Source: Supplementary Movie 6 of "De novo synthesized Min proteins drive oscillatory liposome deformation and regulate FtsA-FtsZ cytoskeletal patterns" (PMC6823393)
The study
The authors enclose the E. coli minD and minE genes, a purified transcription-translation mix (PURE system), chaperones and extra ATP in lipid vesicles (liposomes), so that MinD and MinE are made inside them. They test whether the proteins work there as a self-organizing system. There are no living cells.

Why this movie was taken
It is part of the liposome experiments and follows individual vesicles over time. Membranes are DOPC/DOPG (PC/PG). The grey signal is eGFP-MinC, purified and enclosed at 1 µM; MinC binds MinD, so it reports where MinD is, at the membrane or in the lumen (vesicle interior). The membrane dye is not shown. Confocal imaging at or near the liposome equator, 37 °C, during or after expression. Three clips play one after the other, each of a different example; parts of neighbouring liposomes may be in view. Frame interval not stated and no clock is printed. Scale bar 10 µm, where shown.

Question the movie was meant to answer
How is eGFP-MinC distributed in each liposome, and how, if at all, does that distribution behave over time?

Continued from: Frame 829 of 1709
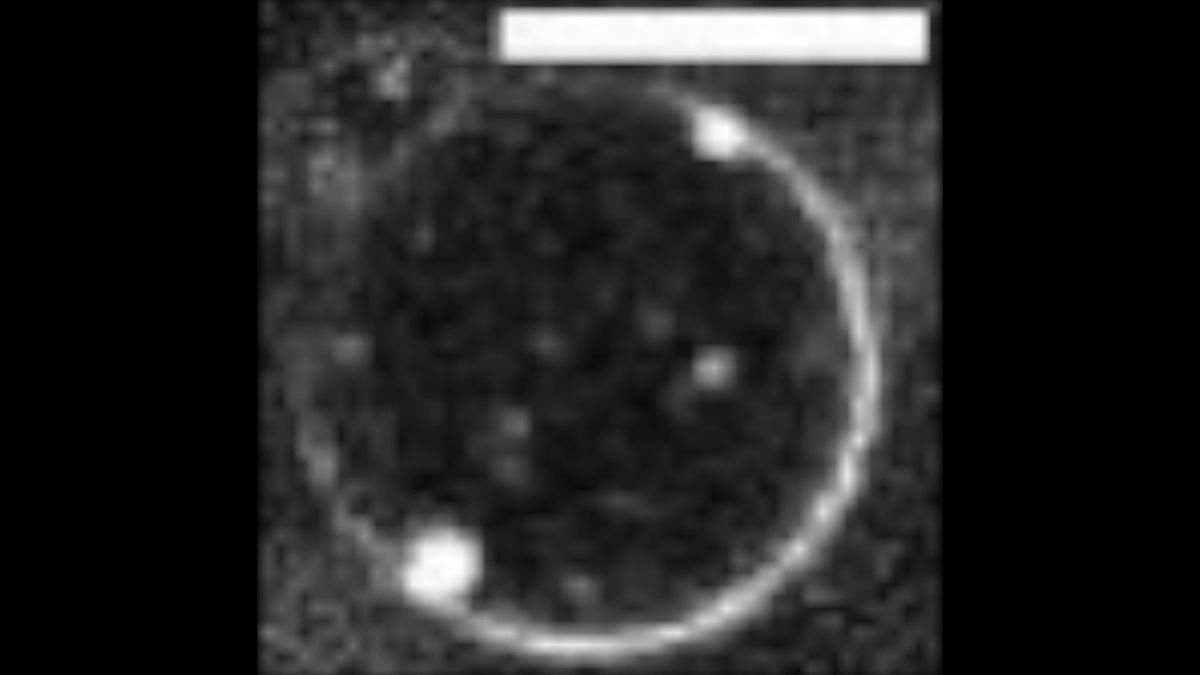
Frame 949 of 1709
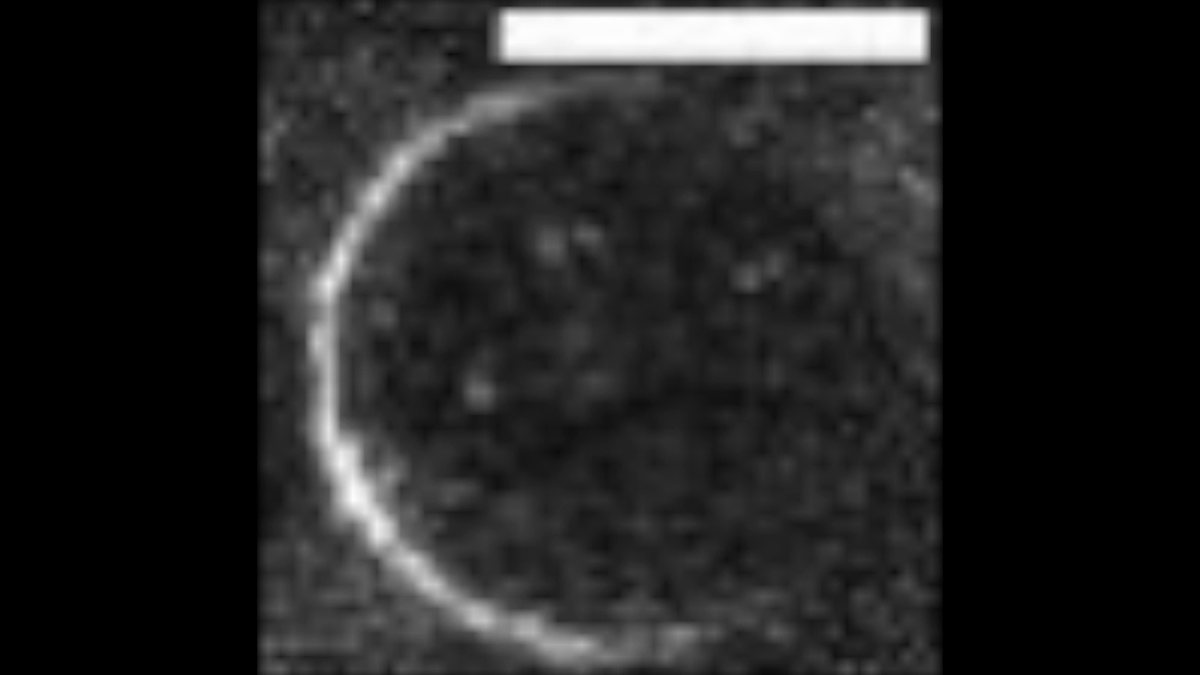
Pulsing has given way to a persistent, polarized MinD zone. The second loading was never released: eGFP-MinC stayed parked on one flank and the base for about 90 movie frames, several times longer than the earlier pulse, while the lumen remained dark in every image. Then the zone moved. It spread thinly up the opposite flank, briefly covered almost the whole rim, and now occupies that second flank while the first is bare. MinD therefore no longer returns to the lumen in bulk. Local release is probably balanced by rebinding elsewhere: MinE strips the old zone while recharged MinD joins the new one. This supports the drift toward a wave I suggested, perhaps because the MinD/MinE balance changed as synthesis continued. The long parking also shows that exchange around the rim need not carry the zone forward at a steady pace.

The large bright bodies near the MinD-rich base are gone from this plane; only faint spots remain. The small neighbour appears alternately filled and ringed, suggesting that it cycles independently.

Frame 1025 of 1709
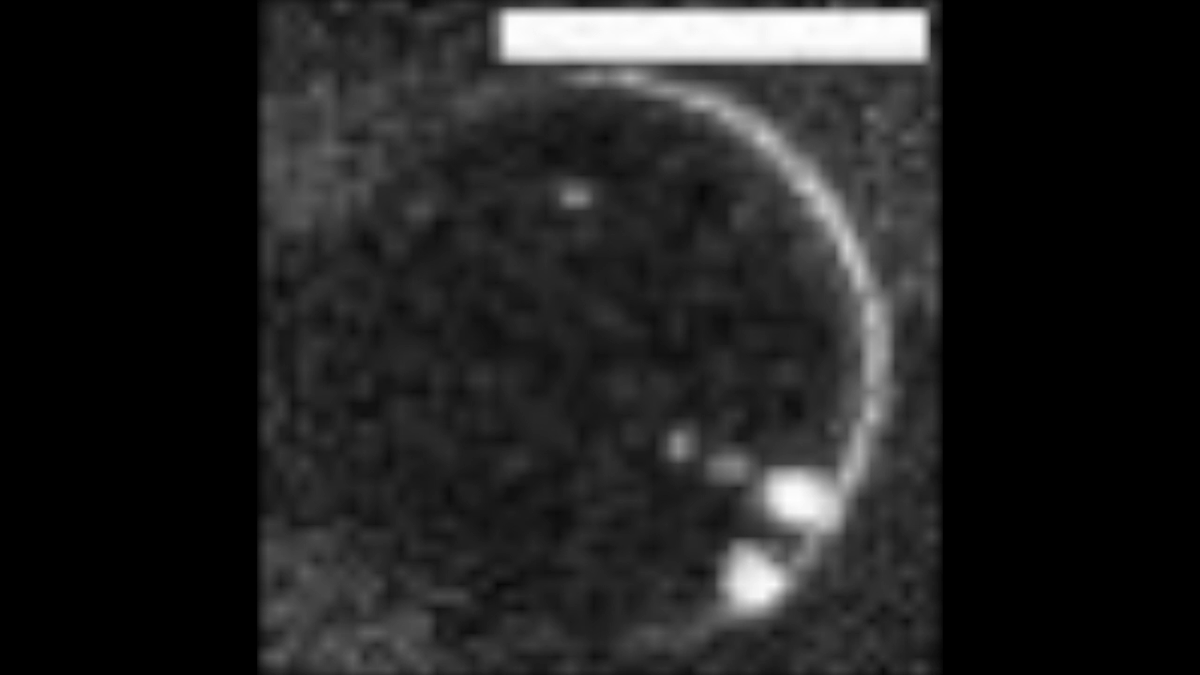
The MinD zone is now travelling around the membrane in a resolved direction, so the shifting polarity in my last note has become a wave. After lingering on the second flank for several samples, eGFP-MinC cleared first from the base and lower flank, crossed the top as a dimmer arc, and reached the first flank as the old side went bare. With the earlier passage through the base, this order amounts to roughly one circuit, though not at an even pace. MinE probably strips the trailing edge while recharged MinD joins the front. The lumen stayed dark, so detached MinD must rebind quickly, although the dim crossing suggests some MinD lay outside the focal plane.

Two very bright bodies flank the membrane near the base now that MinD has returned to that side. This favours internal vesicles or folds that load with the passing wave over permanent aggregates, although drift into focus could also explain them.

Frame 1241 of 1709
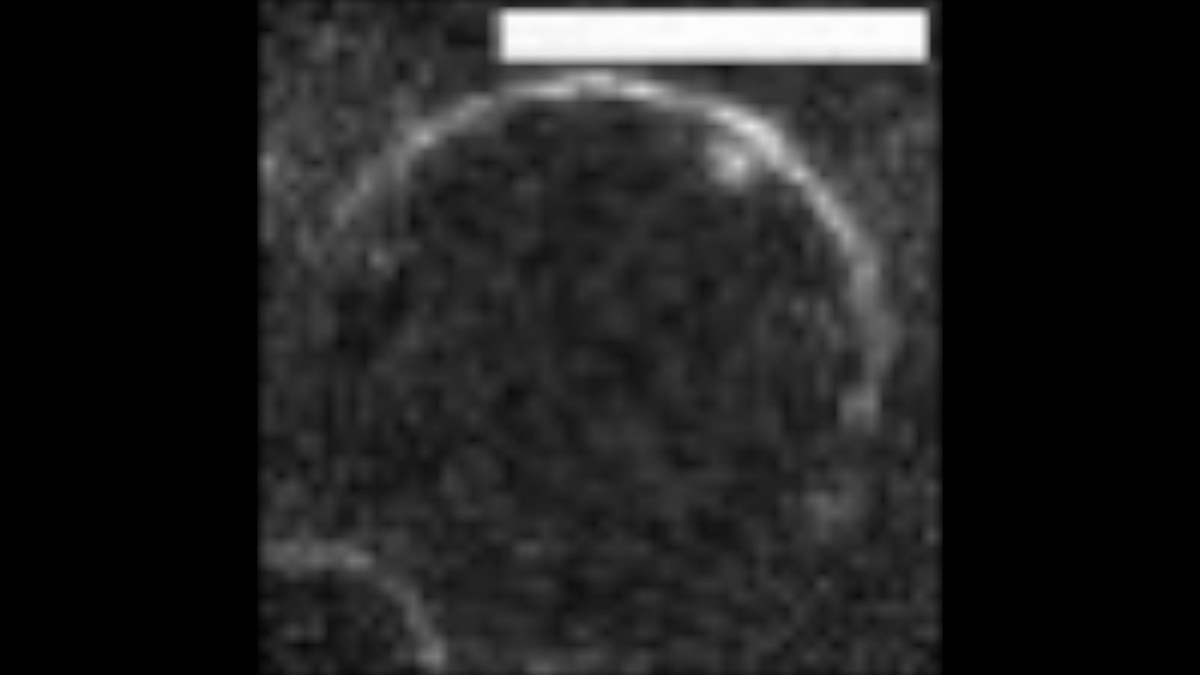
The MinD zone has stalled and then reversed, so the circuit in my last note was not a steady one-way wave. The eGFP-MinC arc first continued down the first flank into the base as the top cleared. It stayed on that flank and base for about 100 movie frames, then withdrew from the base while regrowing over the top, and now spans the top and both upper flanks with the lower first flank bare. The return was smooth and passed through each intermediate position, so no hidden turn is needed. MinE probably gained the upper hand at the base, while freed MinD rebound at the opposite edge. The lumen stayed dark, with no return to bulk release. This wandering polarity fits "uncategorized".

The large bright bodies shifted along the membrane and vanished while that membrane was still MinD-rich. I should therefore correct my preference for loading with the wave: movement through the focal plane explains them better.

A neighbour near the base has twice changed from a hazy fill to a rim around a dark interior, probably its own MinD pulses.

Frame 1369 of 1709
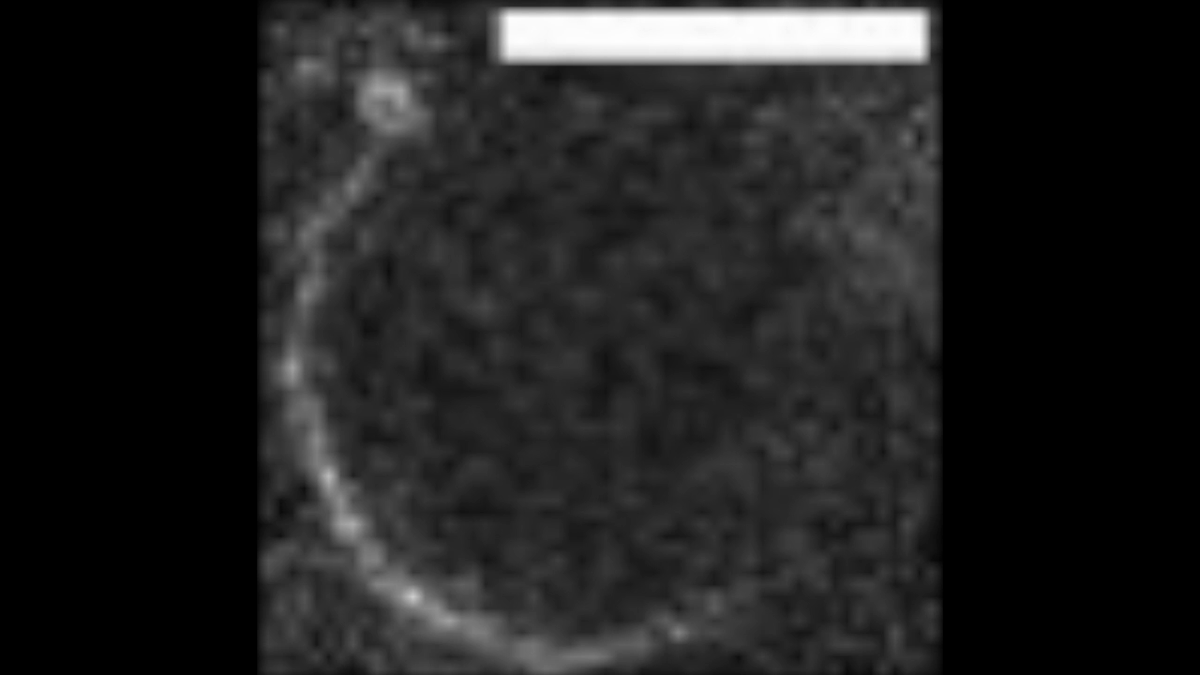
The MinD zone keeps wandering around the membrane, and now it almost leaves the focal plane before returning. The eGFP-MinC arc withdrew from one upper flank, crossed the top, and extended as a thinner band down the flank toward the neighbour. The rim then went nearly bare before faint patches regrew at the base and along that flank, building into the long arc now seen. The lumen stayed darker than the surroundings during the bare phase, so this was not the bulk release of the early pulses. MinD more likely sat on membrane above or below the plane, making this a three-dimensional path that could also explain the earlier stall and reversal.

The bright body at the membrane now looks like a ring about 1.5 µm across, which favours a MinD-coated bud or small vesicle over an aggregate.

The neighbour alternates repeatedly between a hazy fill and a rim around a dark interior. This strengthens the reading that it pulses independently, under the same conditions but in a different mode.

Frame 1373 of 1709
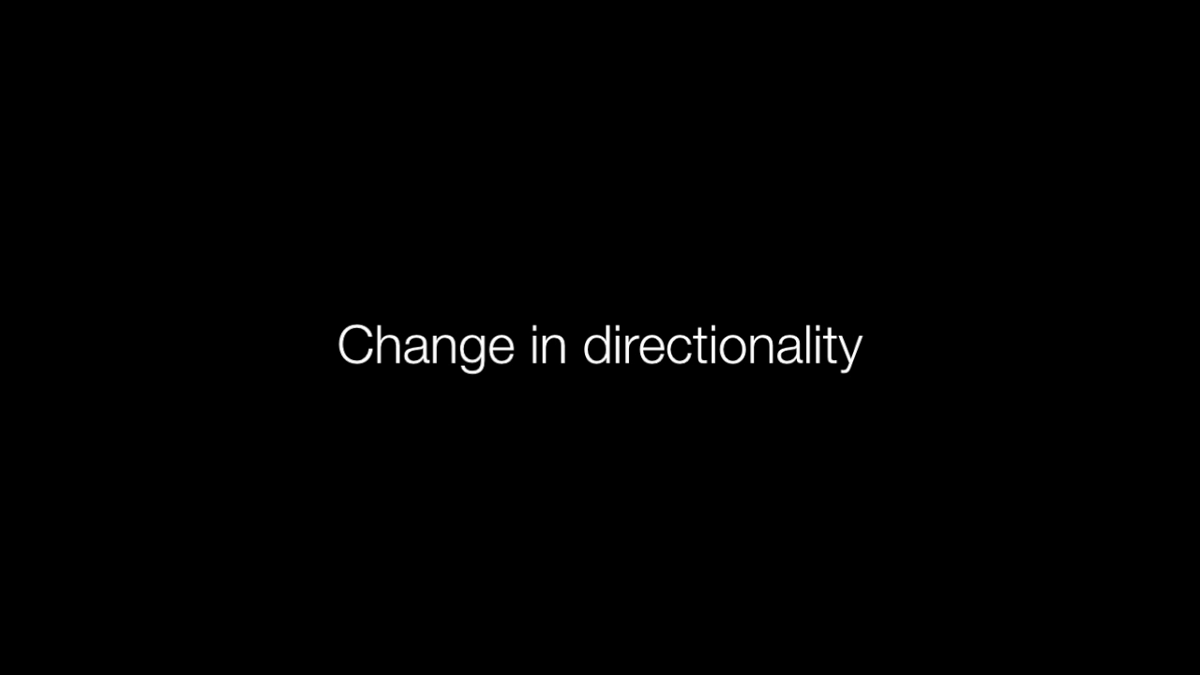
The second vesicle's record ends with MinD, reported by eGFP-MinC, still bound along one flank and the base over a dark lumen, so its Min proteins remained polarized, with no return to bulk pulsing, when the clip was cut. No liposome is visible now. A title introduces a third example as a "change in directionality"; that is the authors' label, not yet something seen here.

In a closed round vesicle, nothing built in should favour one sense of rotation. Direction is probably held by the wave itself: MinE-rich membrane behind the MinD zone resists rebinding, so recharged MinD joins ahead. A reversal would need that asymmetry to be lost and rebuilt the other way, perhaps through a fluctuation, a changing MinD/MinE ratio or a membrane irregularity. A wave axis tilting, or the vesicle rolling, could mimic it in one plane, so convincing evidence would be several ordered passages in each direction.

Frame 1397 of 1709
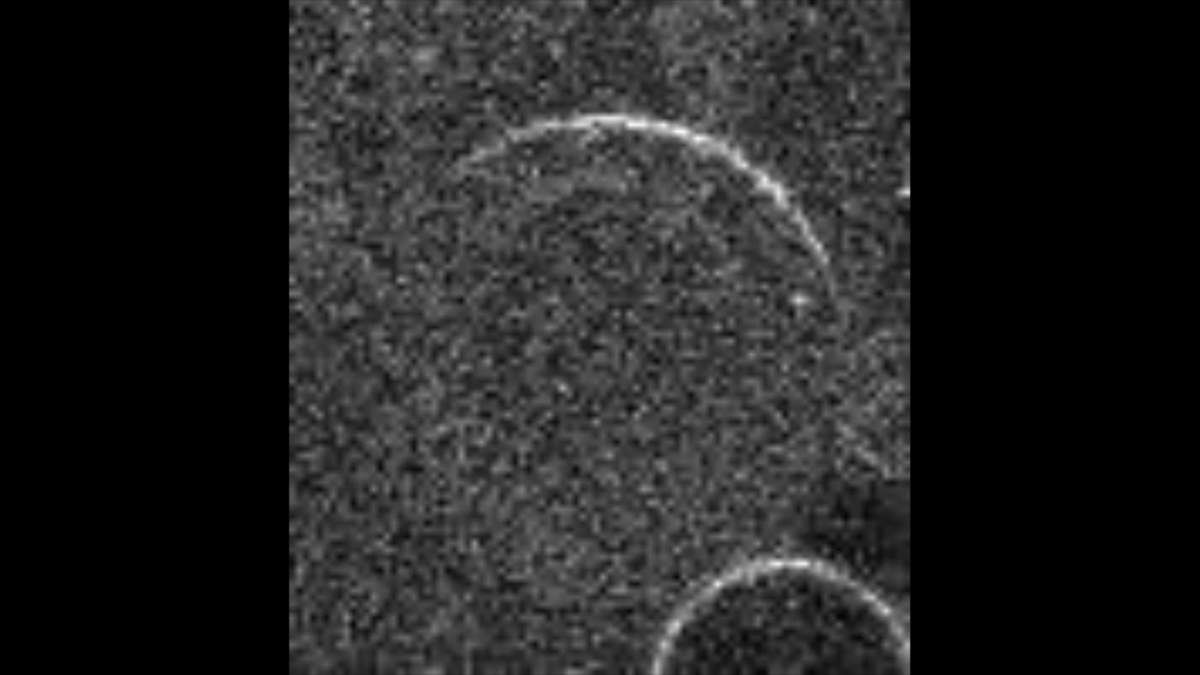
In this third vesicle, MinD is already polarized, so the clip opens with the Min proteins organized in space rather than loading or releasing all around together. eGFP-MinC marks a single arc over the top and one upper flank, roughly a third of the rim, while the rest of the membrane is nearly bare. MinD is probably recruiting more MinD within the arc, with MinE limiting its extent. The arc fades toward both ends, so this one frame cannot show which end is the front or whether it travels at all.

The lumen is slightly brighter than the surroundings, so much of the MinC is probably still free and the arc may be only partly loaded. The smaller neighbour below differs: it has a continuous rim, as far as it is visible, around a clearly darker interior, meaning most of its MinD is on the membrane. In the same study, liposomes making MinD without MinE look like that all the time, so this neighbour may have relatively little active MinE, or be in the loaded phase of a pulse. A bright spot inside the flank may be a small vesicle or an aggregate.

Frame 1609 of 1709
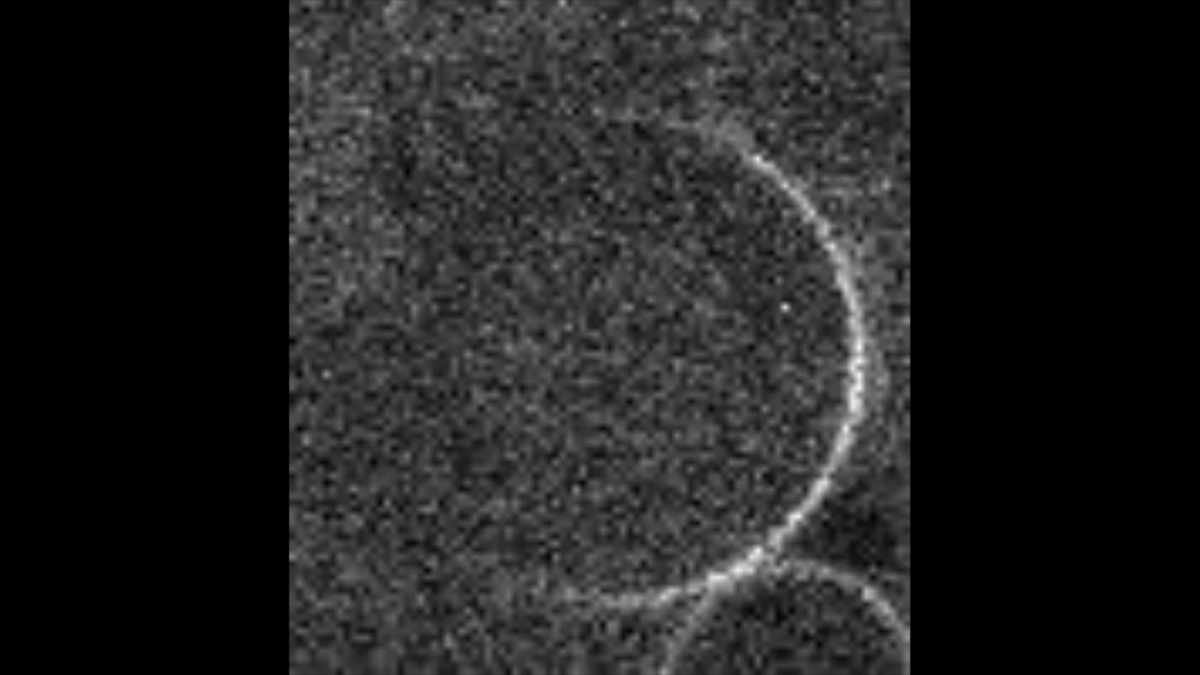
The MinD zone circles this vesicle and then turns back. The eGFP-MinC arc strengthens over the top, runs down the first flank and through the base, and settles on the far side of the base. It later repeats that path from the top, again reaching the far side of the base. There it stops, retreats through the base, and now lies on the first flank. The retreat passes smoothly through each position, so it is a reversal. MinE may have overtaken MinD at the leading edge, leaving the rear free to grow; this is a guess.

Between the two passages a smaller vesicle inside becomes the main site of binding. Its membrane lights up first on the side nearest the outer arc, then all round, while the outer rim empties. The outer arc next returns over the top and first flank as the inner ring fades. The space between them refills little, and the inner vesicle's interior does not darken, so MinD probably moved from the outer membrane to the inner one and back through a shared pool. The second time, the inner membrane loads more faintly, on the outer arc's side.

The neighbour below keeps its full rim throughout, varying only in strength.

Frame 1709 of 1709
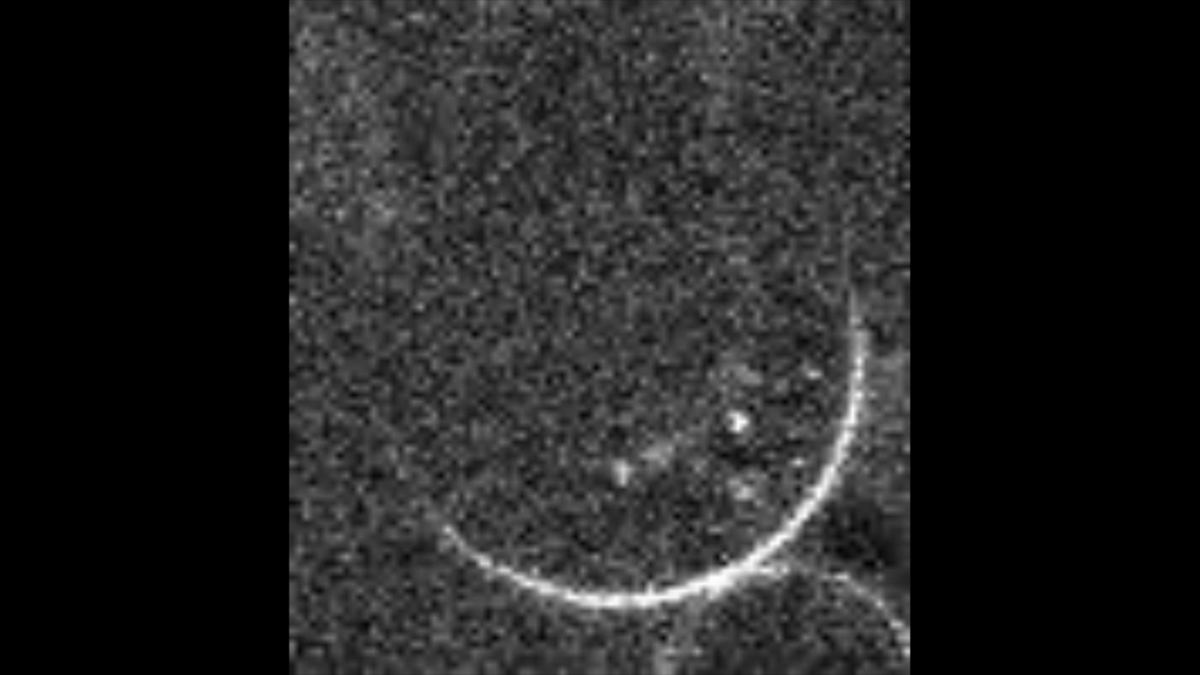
The MinD zone keeps to its new direction and makes nearly one full circuit, so the turn in my last note was a lasting change. The eGFP-MinC arc passes from the first flank over the top, down the far flank, through the base and almost back to the first flank, spanning roughly a third to half the rim at each step. This is the opposite sense to the two passages that came before the turn. With MinE probably clearing the rear and recharged MinD joining ahead, the new direction sustains itself; what flipped it is not visible, and in one plane a tilting wave axis remains possible.

The inner vesicle's MinD arc now keeps to the same side as the outer one: strong and wide when the outer zone is over the top, then fading toward the far flank, and faint at the base. Its interior stays even, and the outer rim does not empty this time, so only part of the MinD goes there. That still favours a MinD/MinE pool shared through the space between the membranes over independent cycling. Bright bodies near the base appear as MinD arrives, probably small vesicles, though drift into focus is possible.

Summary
MinD and MinE, synthesized inside the liposomes, repeatedly redistribute eGFP-MinC between lumen and membrane and around the rim. From other work, ATP-bound MinD binds membrane cooperatively and carries MinC. MinE triggers hydrolysis and release, and MinD recharges before rebinding. No clock is given, so times are frame numbers.

The first liposome pulsed three times, with the whole rim loaded near 60, 115 and 170. The lumen refilled fully after two pulses but only partly after the third. MinD then gathered on one flank (190–211), and from about 240 a zone circled the rim in one constant direction until 701, at roughly 90–115 frames per circuit, over a dark lumen.

The second liposome loaded all around within one image (754), released MinD more slowly and incompletely (by 790), and reloaded with a lag around the rim (808–829). That load was never released. The zone parked on one side until about 920, moved around to the first flank by 1025, stalled, reversed from about 1170, and nearly left the plane (1300–1342) before returning.

In the third liposome a single arc twice ran from the top through the first flank and base, turned back near 1565–1590, and made almost a full circuit the other way by 1709. Near 1480 most MinD sat on an inner vesicle while the outer rim was nearly bare.

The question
EGFP-MinC is not fixed: it alternates between an even lumenal fill and the whole rim (pulsing), or occupies a partial arc that moves around the rim. Single vesicles change mode: pulsing to circling (first), pulsing to a zone that parks, travels and reverses (second), and a reversal of circling direction (third). In the same study's control movie, MinD alone gives a stable rim and MinE alone a lumenal signal, so the alternation needs both.

Limits remain. One focal plane cannot exclude tilted paths or vesicle rolling, and the outer zone was hardly visible between the third vesicle's first two passages. Without frame intervals I cannot give periods. MinE was not imaged, so its role is inferred, and nothing here shows what triggers a change of mode.

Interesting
First, liposome one became angular at each loading and rounded up while its rim was still visible but dimming (58–76, 112–127, 166–181); angular outlines recurred during circling. MinD probably bends slack membrane reversibly. Moderate to high confidence: another movie of the study shows liposomes with membrane dye, in hypertonic medium, deforming when MinD loads. Reversible deformation of deflated vesicles by encapsulated MinDE is known, though similar shape changes can follow protein binding without energy use [PMC7986748]. Test: image membrane dye in three dimensions at varied tension, and compare non-hydrolysing MinD or no MinE.

Second, in liposome three MinD shifted from the outer membrane to the inner vesicle and back (1459–1495), and later loaded both on the same side. The inner interior did not darken, which favours a shared pool between the membranes. Moderate confidence. Test: make nested vesicles with the genes only between the membranes, and measure phase as the gap changes.

Third, loss of full lumen refilling came before or with the end of pulsing in liposomes one and two, while a neighbour of liposome two kept alternating between fill and rim (1171–1354). Rising protein levels or a changing MinD/MinE ratio may select the mode. Low confidence, from few vesicles. On flat membranes the MinE:MinD ratio affects how waves respond to flow, and at intermediate ratios both propagation directions are stable [PMC9883515]. Test: enclose purified MinD and MinE at fixed ratios in sized vesicles, and separately stop translation midway to see whether modes still switch.

